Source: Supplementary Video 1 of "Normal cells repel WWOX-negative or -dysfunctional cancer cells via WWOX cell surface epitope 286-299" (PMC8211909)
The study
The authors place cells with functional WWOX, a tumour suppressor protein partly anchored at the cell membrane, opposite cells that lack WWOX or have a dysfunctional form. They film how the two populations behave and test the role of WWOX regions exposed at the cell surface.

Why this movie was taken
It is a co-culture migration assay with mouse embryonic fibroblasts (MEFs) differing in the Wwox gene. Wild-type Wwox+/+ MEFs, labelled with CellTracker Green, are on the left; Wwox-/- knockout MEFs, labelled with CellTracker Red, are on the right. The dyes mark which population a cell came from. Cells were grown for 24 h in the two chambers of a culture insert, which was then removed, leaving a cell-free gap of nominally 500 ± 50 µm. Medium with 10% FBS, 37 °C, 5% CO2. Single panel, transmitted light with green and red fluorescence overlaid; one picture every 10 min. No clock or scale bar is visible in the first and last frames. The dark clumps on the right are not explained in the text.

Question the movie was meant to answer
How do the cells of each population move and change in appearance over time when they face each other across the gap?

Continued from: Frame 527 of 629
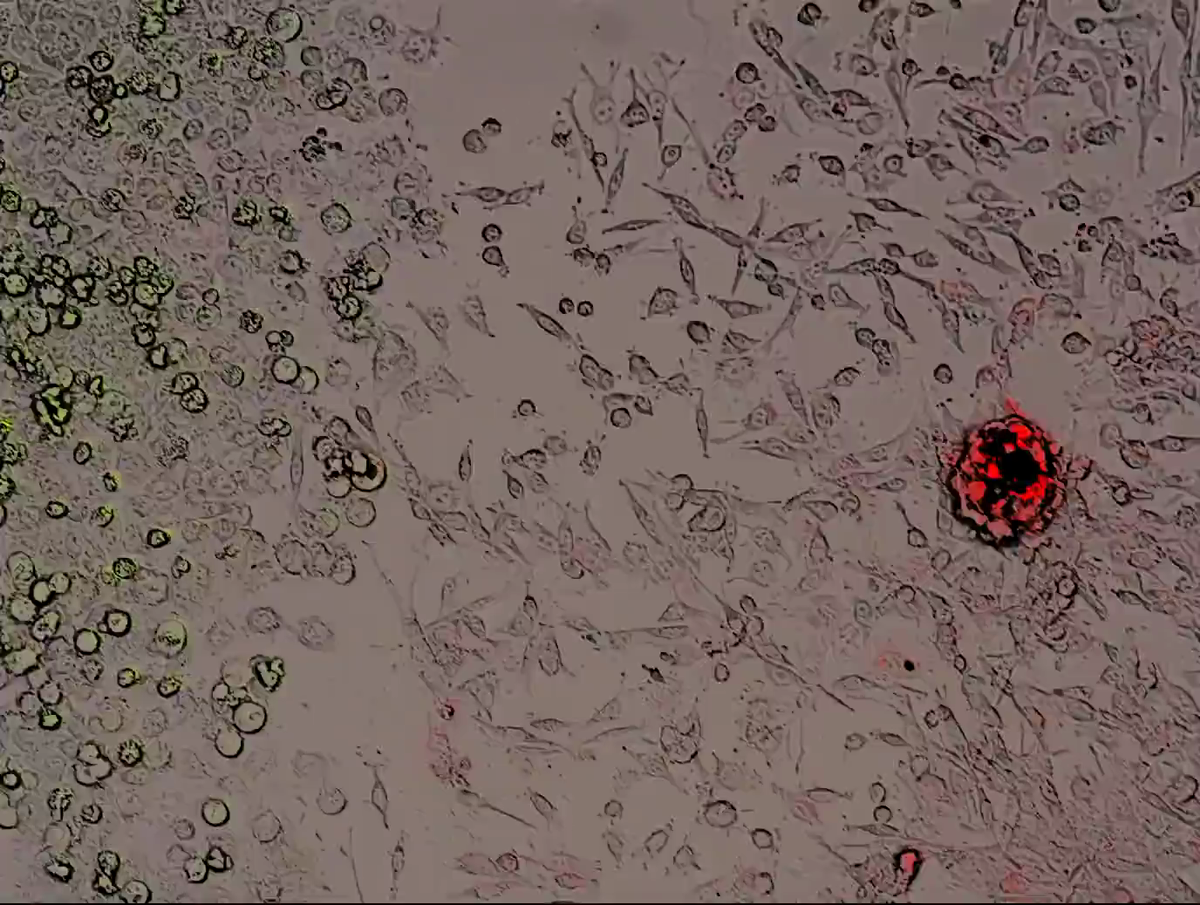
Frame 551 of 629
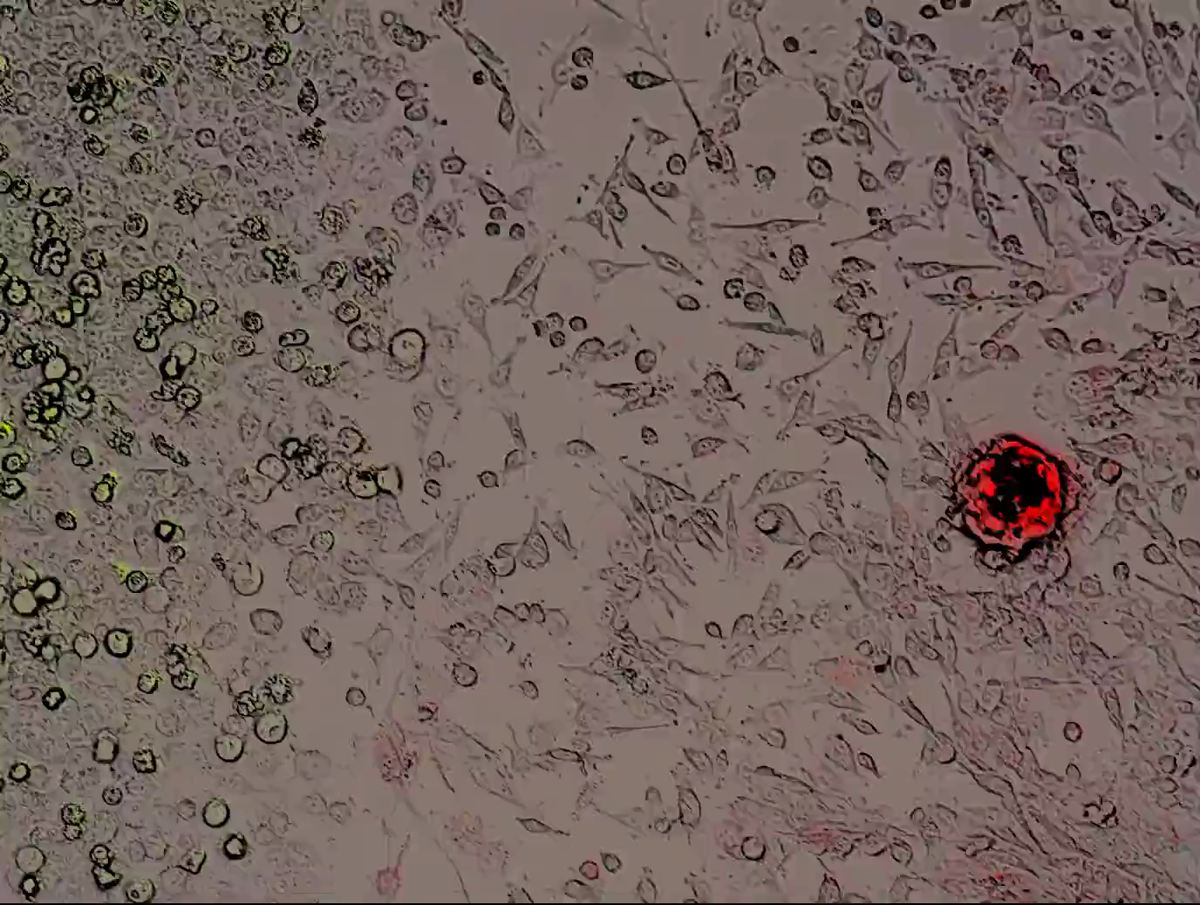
The Wwox-/- population now occupies more of the gap, including its upper end, while single cells keep resetting their polarity instead of forming a front. Over these 60 min, spindles enter the formerly open strip beside the upper wild-type margin, mainly after about 30 min. Others in mid-gap elongate, shorten and turn, as exploratory migration would produce. In the lower gap, a large granular dye-bearing knockout cell or group creeps roughly 40 µm toward the wild-type side, the opposite of what contact repulsion alone predicts. It is separate from the progeny of the three-way division.

At the wild-type bulge, a broad flat cell of uncertain origin gives way by about 20 min to a large round one that persists. Forty minutes of rounding still allows mitosis, but its size suggests lost grip or swelling. The rosette divides into two groups, so its crowding was reversible, and the slender spindle lying behind it is last clear at about 30 min. The wild-type front itself scarcely advances.

The knockout ball stays compact.

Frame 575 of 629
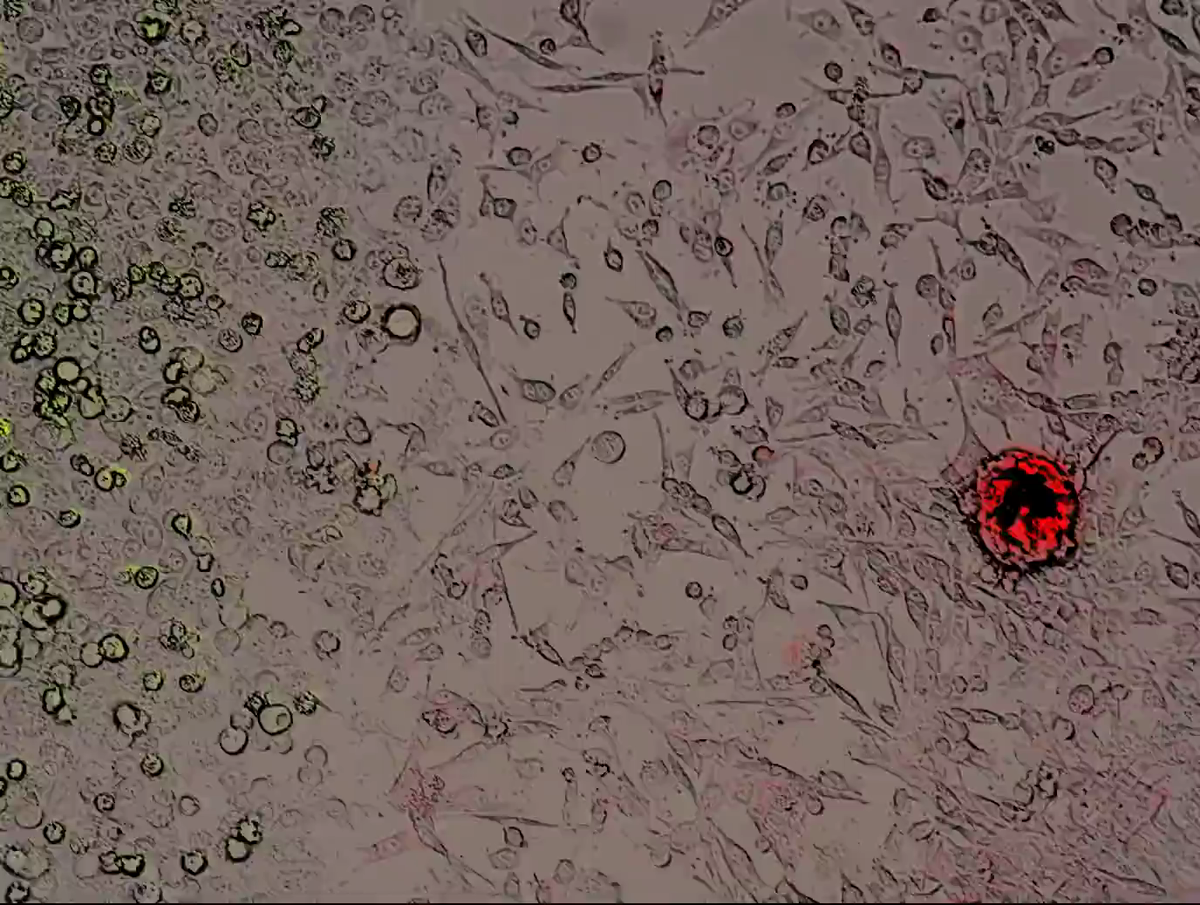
The knockout population keeps filling the gap by repeated repolarization, while the compact ball reconnects with spread neighbours. Over these 60 min, round cells on its lower side come and go. By the end, thin processes join its upper side and it has drifted slightly away from the gap, so traction probably persists, from its own cells or from those attached to it.

Near the wild-type bulge, a very long Wwox-/- spindle lies along the margin from about 40 min instead of entering, and at the gap's upper end two spindles now cross, so contact with one another does not keep these cells apart. The lower dye-bearing group stretches, then bunches up slightly farther back; its approach to the wild-type cells was not sustained.

The wild-type front again barely moves. The large round cell at its bulge has now lasted about 1 h 40 min and ends as a clear, sharp-rimmed sphere, which fits swelling better than mitosis. Two round rosette cells become a dark, irregular cluster by about 50 min with a speck of knockout dye. It lies where the particle-bearing cell had been, so its host has probably collapsed and exposed the old particle, rather than a new Wwox-/- cell having entered.

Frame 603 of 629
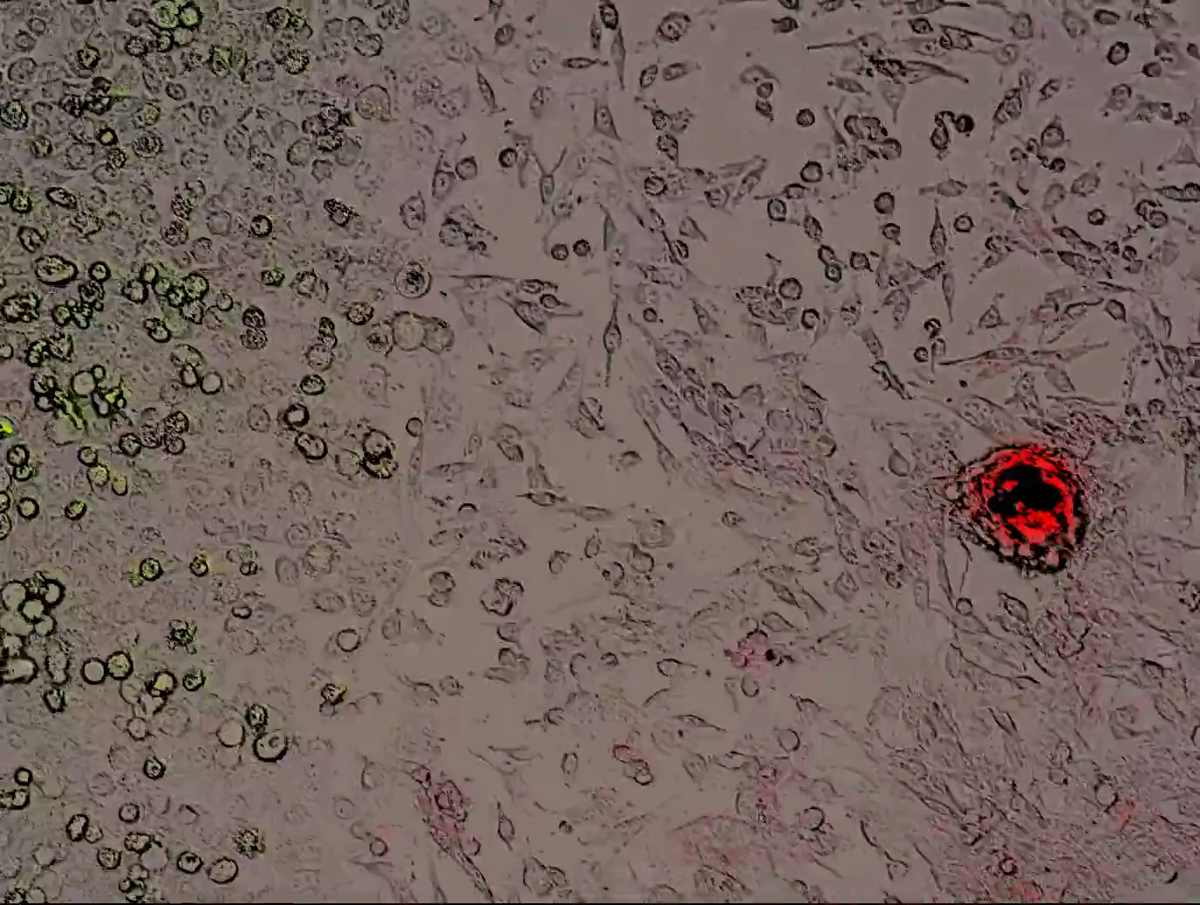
The knockout population now reorganizes, condensing into an oblique stream between mid-gap and the ball while cells farther up round up and leave bare patches. Over these 1 h 10 min, round cells gap-side of the ball become a grape-like cluster by about 30 min, then spread into this stream, whose cells are most aligned at about 1 h. Division followed by respreading could supply some of its cells, and mutual traction or contact guidance probably aligns them.

The ball's smooth outline becomes lopsided, with a flattened fringe and a denser band of spread cells above it. Some of its cells are probably regaining grip and exchanging pull with neighbours.

The long spindle beside the wild-type margin shortens within about 20 min; later, forked Wwox-/- cells reach up to the bulge without visible entry. The wild-type front barely moves, but its swollen cell loses its sharp rim after about 40 min and a pale doublet lies there, suggesting flattening, late division or a leaking cell. The rosette cluster rounds up for a time, puts out a large tubular bleb, and is a dark, dye-speckled clump again by the end, as a dying cell holding debris might be.

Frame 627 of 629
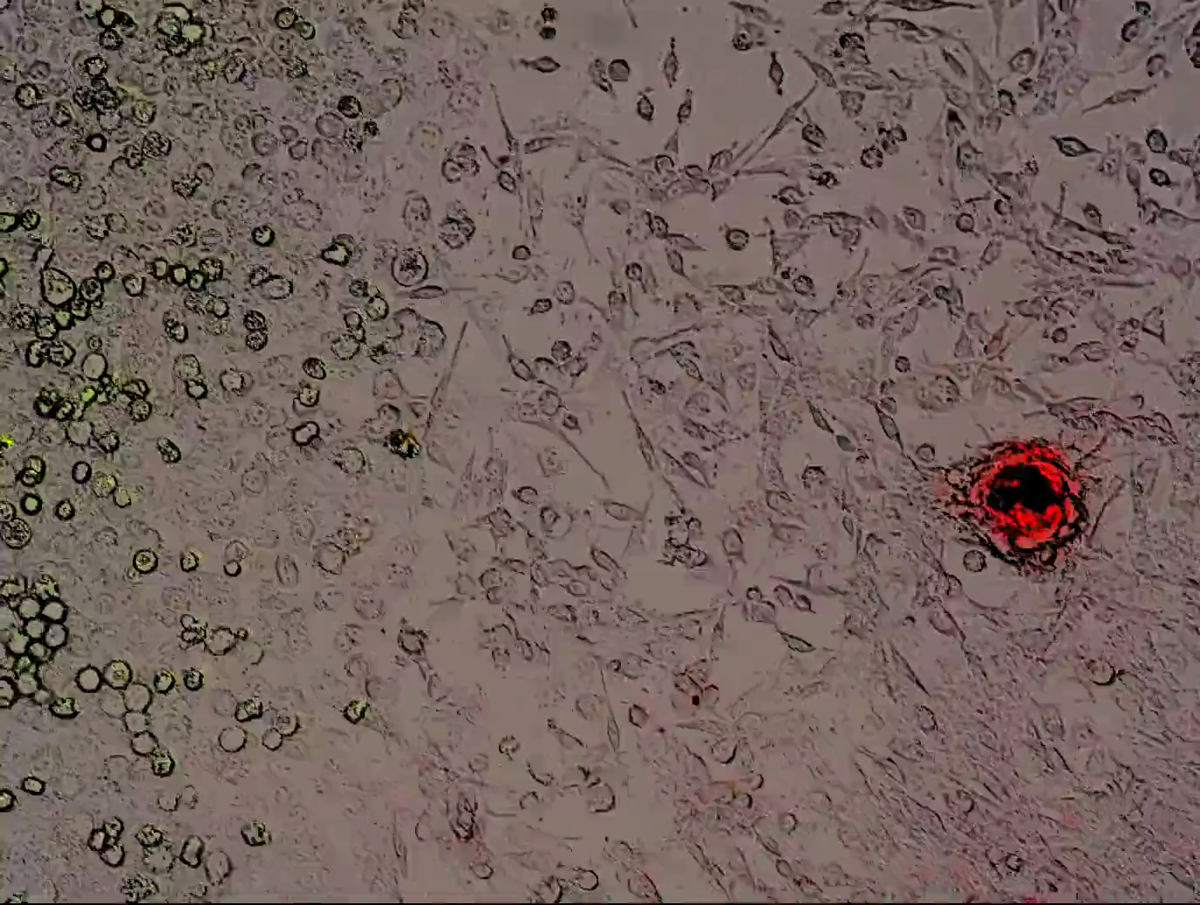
The knockout stream proves transient: over these 60 min its cells disperse into a looser network of flat cells and differently oriented spindles. The compact stream begins opening within about 20 min, and higher up many round Wwox-/- cells elongate, some joining end to end. Renewed adhesion and shifting polarity probably drive both changes, so the earlier alignment was not a stable collective front. In mid-gap, a tight cluster of small bodies lies where a round cell had been; this could be another multipolar division or blebbing death.

A slender spindle lies along the wild-type margin without visibly entering. Dark-rimmed wild-type cells farther back, already clumped, pack into a tighter cobblestone cluster, probably through lost substrate grip and mutual adhesion, while the front stays put. The rosette still contains a dark, dye-speckled clump, in keeping with retained knockout debris. The knockout ball stays anchored, with processes around its rim.

Near the movie's end, Wwox-/- cells have filled the gap individually; dispersal and contact are supported, but WWOX-dependent sensing is not proven.

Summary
Fibroblasts close open space by protruding, gripping the substrate and contracting, and the two populations did this differently. The file shows each picture for four frames, so at one picture per 10 min the movie spans about 26 h. Wwox-/- MEFs started leaving their margin by about 2 h and dispersed as single cells that kept switching between round, spread and spindle forms. Their scouts had passed mid-gap by 12 h and touched the wild-type margin near 14.5 h. That is nearly 30 µm per hour for the leaders, taking the nominal gap as scale. Knockout cells filled most of the gap by 26 h, with division contributing. Meanwhile the rear knockout layer contracted into a cord (6–10 h), then a ball (by 16.5 h), probably through actomyosin tension outweighing adhesion.

Wild-type MEFs stayed crowded and cohesive, with many rounded cells, and their edge crept only about 65–100 µm in 16–23 h. Some rounded cells divided normally, some stayed round for hours, and a few ballooned or broke up. CellTracker faded early, so cell origin at the meeting zone is often uncertain.

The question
The movie answers this partly. It clearly shows distinct styles of movement: knockout cells spread individually, with changing polarity and often very long processes (frames 49–251, 399, 527), whereas wild-type cells creep as a crowded sheet with increasing rounding (frames 1, 251, 627). The same contrast was reported before (PMC6529460). Near the wild-type margin, knockout scouts variously turned along it, retracted, rounded or stayed. The first arrival rounded against a wild-type cell, divided, and its daughters turned back (frames 351–403). None clearly entered, although one slender spindle of unknown origin lay inside the sheet (frames 519–539).

The movie does not prove that either population senses the other. That earlier study described knockout cells backing away from wild-type cells, and merging with their own kind. Here, however, knockout cells also moved into empty areas on their own side, and they turned and retracted far from wild-type cells. Uneven density, one recording and no same-genotype control prevent attributing the difference to WWOX.

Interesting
1. The knockout layer condensed into a ball around dark clumps, while nearby cells dispersed (frames 143–399). Cell-cell pulling may have exceeded substrate grip. I am fairly confident of contraction, less of its cause; the clumps may have seeded it. Laser-cut the cord, inhibit myosin II, and compare clump-free cultures.

2. Some knockout cells rounded for 20–30 min, split into three or more lobes at once, and gave small cells that spread (frames 51–87 and 479–515). This is probably multipolar division, perhaps from extra centrosomes. Confidence is fairly high for these two, low for the late cluster at frame 627. Film histone and tubulin reporters in both genotypes, then restore Wwox.

3. A dark particle with knockout dye lay among wild-type cells from frame 1 and was inside a round one from about frame 71. That host swelled, and dye reappeared where it lay when it probably collapsed (frame 571). Another wild-type edge cell ballooned abruptly and broke up about 2.5 h later (frames 415–495). Wild-type cells may engulf knockout debris, and some may die facing knockout cells. Confidence is moderate for engulfment, low for cause of death. Use confocal sectioning with a pH-sensitive debris label and a death dye, with wild-type cells facing wild-type as control.

